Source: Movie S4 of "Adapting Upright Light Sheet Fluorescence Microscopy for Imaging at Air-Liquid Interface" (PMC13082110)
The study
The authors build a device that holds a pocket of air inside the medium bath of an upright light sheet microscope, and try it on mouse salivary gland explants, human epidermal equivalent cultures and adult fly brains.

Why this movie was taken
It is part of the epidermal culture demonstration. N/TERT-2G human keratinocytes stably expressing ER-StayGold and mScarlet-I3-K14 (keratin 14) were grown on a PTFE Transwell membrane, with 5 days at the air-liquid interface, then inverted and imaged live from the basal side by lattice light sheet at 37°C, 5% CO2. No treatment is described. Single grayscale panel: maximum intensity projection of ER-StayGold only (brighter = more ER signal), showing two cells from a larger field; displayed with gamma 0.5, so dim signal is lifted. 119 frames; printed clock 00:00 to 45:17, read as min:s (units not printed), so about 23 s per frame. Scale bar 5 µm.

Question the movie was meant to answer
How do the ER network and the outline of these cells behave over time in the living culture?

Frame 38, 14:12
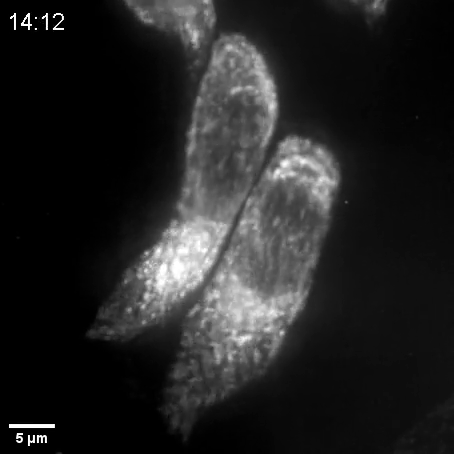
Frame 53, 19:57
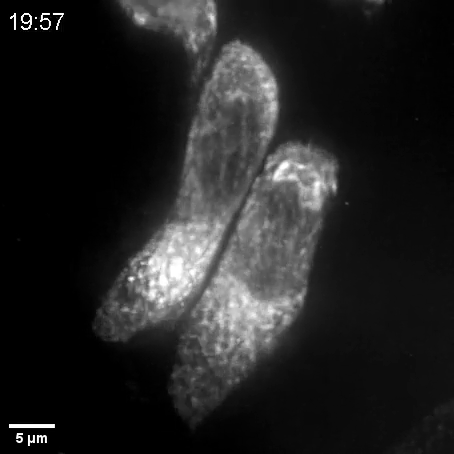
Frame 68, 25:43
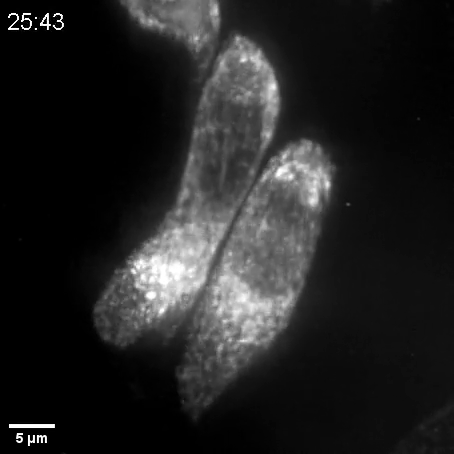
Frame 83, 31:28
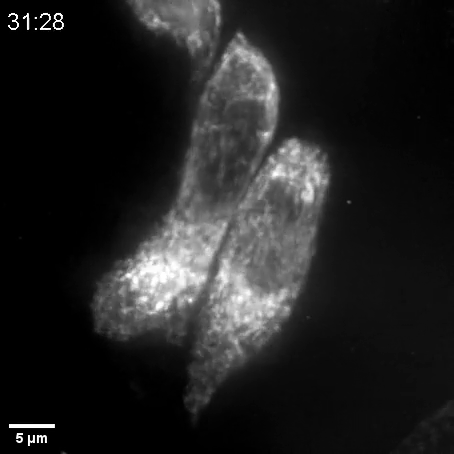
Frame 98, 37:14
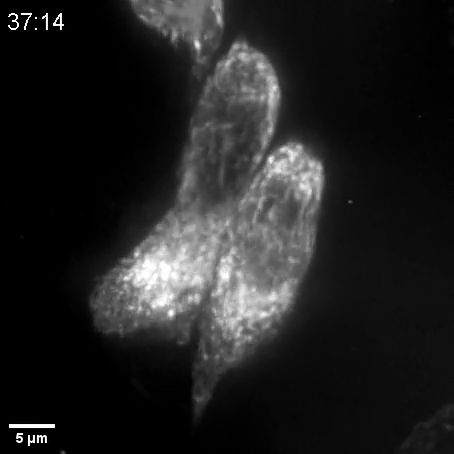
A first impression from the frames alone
Neighbouring keratinocytes trade ER-filled footprint: one taper broadens while the other thins to an anchored process. Seen: both tapers gain ER until about frame 31-34. The left then widens into a two-lobed fan, while the right narrows to a thin process whose tip largely keeps its reach. Neither shows net axial migration. Inference: the basal footprint may be passing from one cell to the other, with the right cell keeping a thin foot as it is squeezed or starts to leave the layer. Mechanical coupling or independent behaviour are alternatives, as are unlabelled K14 neighbours shaping each cell. The early joint growth argues against simple competition throughout. Nothing in the background predicts opposite fates for adjacent cells with the same polarity.

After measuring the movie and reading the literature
One skin cell's front widens, neighbour's thins
In one pair of cells in a living skin culture, the front of one spread from about 8–9 to 13 µm wide while its neighbour's front shrank from about 11 to 2 µm, but most of the ground the shrinking cell gave up was not taken by the spreading cell.

Two elongated human keratinocytes lie side by side, each with a dim, ER-filled taper pointing the same way. The first reader saw the left taper broaden and the right one thin to a process whose tip largely stays put. In this one pair that is correct. From about frame 34 the right taper narrows from 10.8 to 1.8 µm at the middle threshold while the left widens from 8.4 to 12.6 µm; the direction holds at three thresholds. Bleaching and drift are too small to explain it. The reader's early joint growth is not robust: it depends on threshold, and in Movie S3 the two fronts change in opposite directions at first.

What the movie cannot test should come first for the meaning: there is no membrane marker, depth, contact surface or fate, and one pair cannot separate coupling from coincidence.

Within those limits, direct transfer of ground does not fit. Of 64-79 µm² lost by the right front, 9-17 µm² became left cell, and none along the thinning process itself. Across thresholds and with a 1 µm border tolerance the share is at most 29%. Most of the left's gain at the middle threshold came from ground without ER label, and the combined projected area fell by about 12%. Some results point the other way: the areas remain negatively correlated after detrending, -0.35 to -0.60, and some ground near the seam does pass over. But in S3, 17 of 50 non-adjacent pairs correlate as negatively as this pair, and 24 of 50 after detrending.

K14-bright cells without ER label overlap both tapers in S3. I tested whether K14 signal rises where the right taper withdrew: it does not, 109 to 107.5 grey, though the control falls. Invasion by a neighbour is thus not shown. The seam between the cells fades late, so overlap in depth is possible.

I favour ordinary remodelling of two cell fronts, independent or loosely coupled (inference, about 55%). The right cell could be starting to leave the layer: delaminating mouse cells show a narrow basal process over 30-60 min, the nearest known result. What is left as new is a single adjacent pair showing both changes.

The paper describes 'extension of the cell body' with an arrow on the left taper in Figure 3C; the right cell's thinning is visible there but unmarked. Figure S2 shows mounting only. Outlining both cells and their K14-bright neighbours in the unprojected two-channel stacks would decide it.

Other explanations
1. Direct exchange of basal footprint, about 10%. Against: in this 1 pair 71% or more of the lost ground is not taken at any threshold, and the union shrinks. For: opposite changes, negative detrended S4 correlation. Contact with the membrane is untested.
2. Right cell starting to leave the layer, about 15%. For: thin process with tip largely kept, shrinking projection; a narrow basal process over 30-60 min is reported in mouse. Untested: depth, K10, fate; the cell does not exit by the end.
3. Shaping by K14-bright, ER-unlabelled neighbours, about 10%. For: they overlap both tapers and the wedge in S3. Test run: K14 signal in ground vacated by the right taper does not rise, 109 to 107.5 grey from frame 46 to 94, against a control falling 92.5 to 85.1; ground gained by the left cell 100.5 to 82.8. So no clear invasion; the relative rise over control (1.18 to 1.26) is small, and overlap in a rendering limits this.
4. Tilt or sliding in z as sole cause, about 5%. For: seam fades late. Depth untested.
5. ER withdrawing from an unchanged cell edge, about 5%: no membrane marker, so not excluded. Bleaching and drift rejected as causes.

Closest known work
Nearest: PMC13120672 (passages opened): live mouse embryonic epidermis; delaminating cells adopt a narrow basal process, 30-60 min. Same: form and time scale of the right cell. Differs: viewed relative to the basement membrane; no paired widening of a neighbour in the passages read.
PMC9729105 (passages opened): adult mouse basal cells shrink their matrix footprint over about 36 h before leaving. Slower, membrane label, measured at the matrix.
PMC13759492 (passages opened): human keratinocytes at an air-liquid interface; basal cells progressively reduce matrix attachment and intercalate upwards. Actin label; no pairing in the passages read.
PMC8163813 (passages opened): time-lapse of delamination with a nuclear label; no tapers in the passages read.
PMC10881163 (not opened; abstract start): broad stable protrusion in migrating keratinocytes.
PMC6214709 (Mesa 2018) not available.
Left as new: only that one adjacent human pair shows broadening and thinning together, with little direct transfer.

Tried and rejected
First segmentation discarded: clock masking hit the time axis and the upper left cell was mislabelled; redone in a check. First drift tracker failed, redone in a check. In S3, the central long cell's process width at rows 800-820 was contaminated by the cell below and not used; two first controls (lowleft and mid_proc boxes) were dropped in a check. Box areas in a perspective rendering are affected by cropping and display and serve only as a warning against reading correlations. K14 outlines of the vacated ground were not separable; mean K14 was measured instead and did not support neighbour invasion clearly.

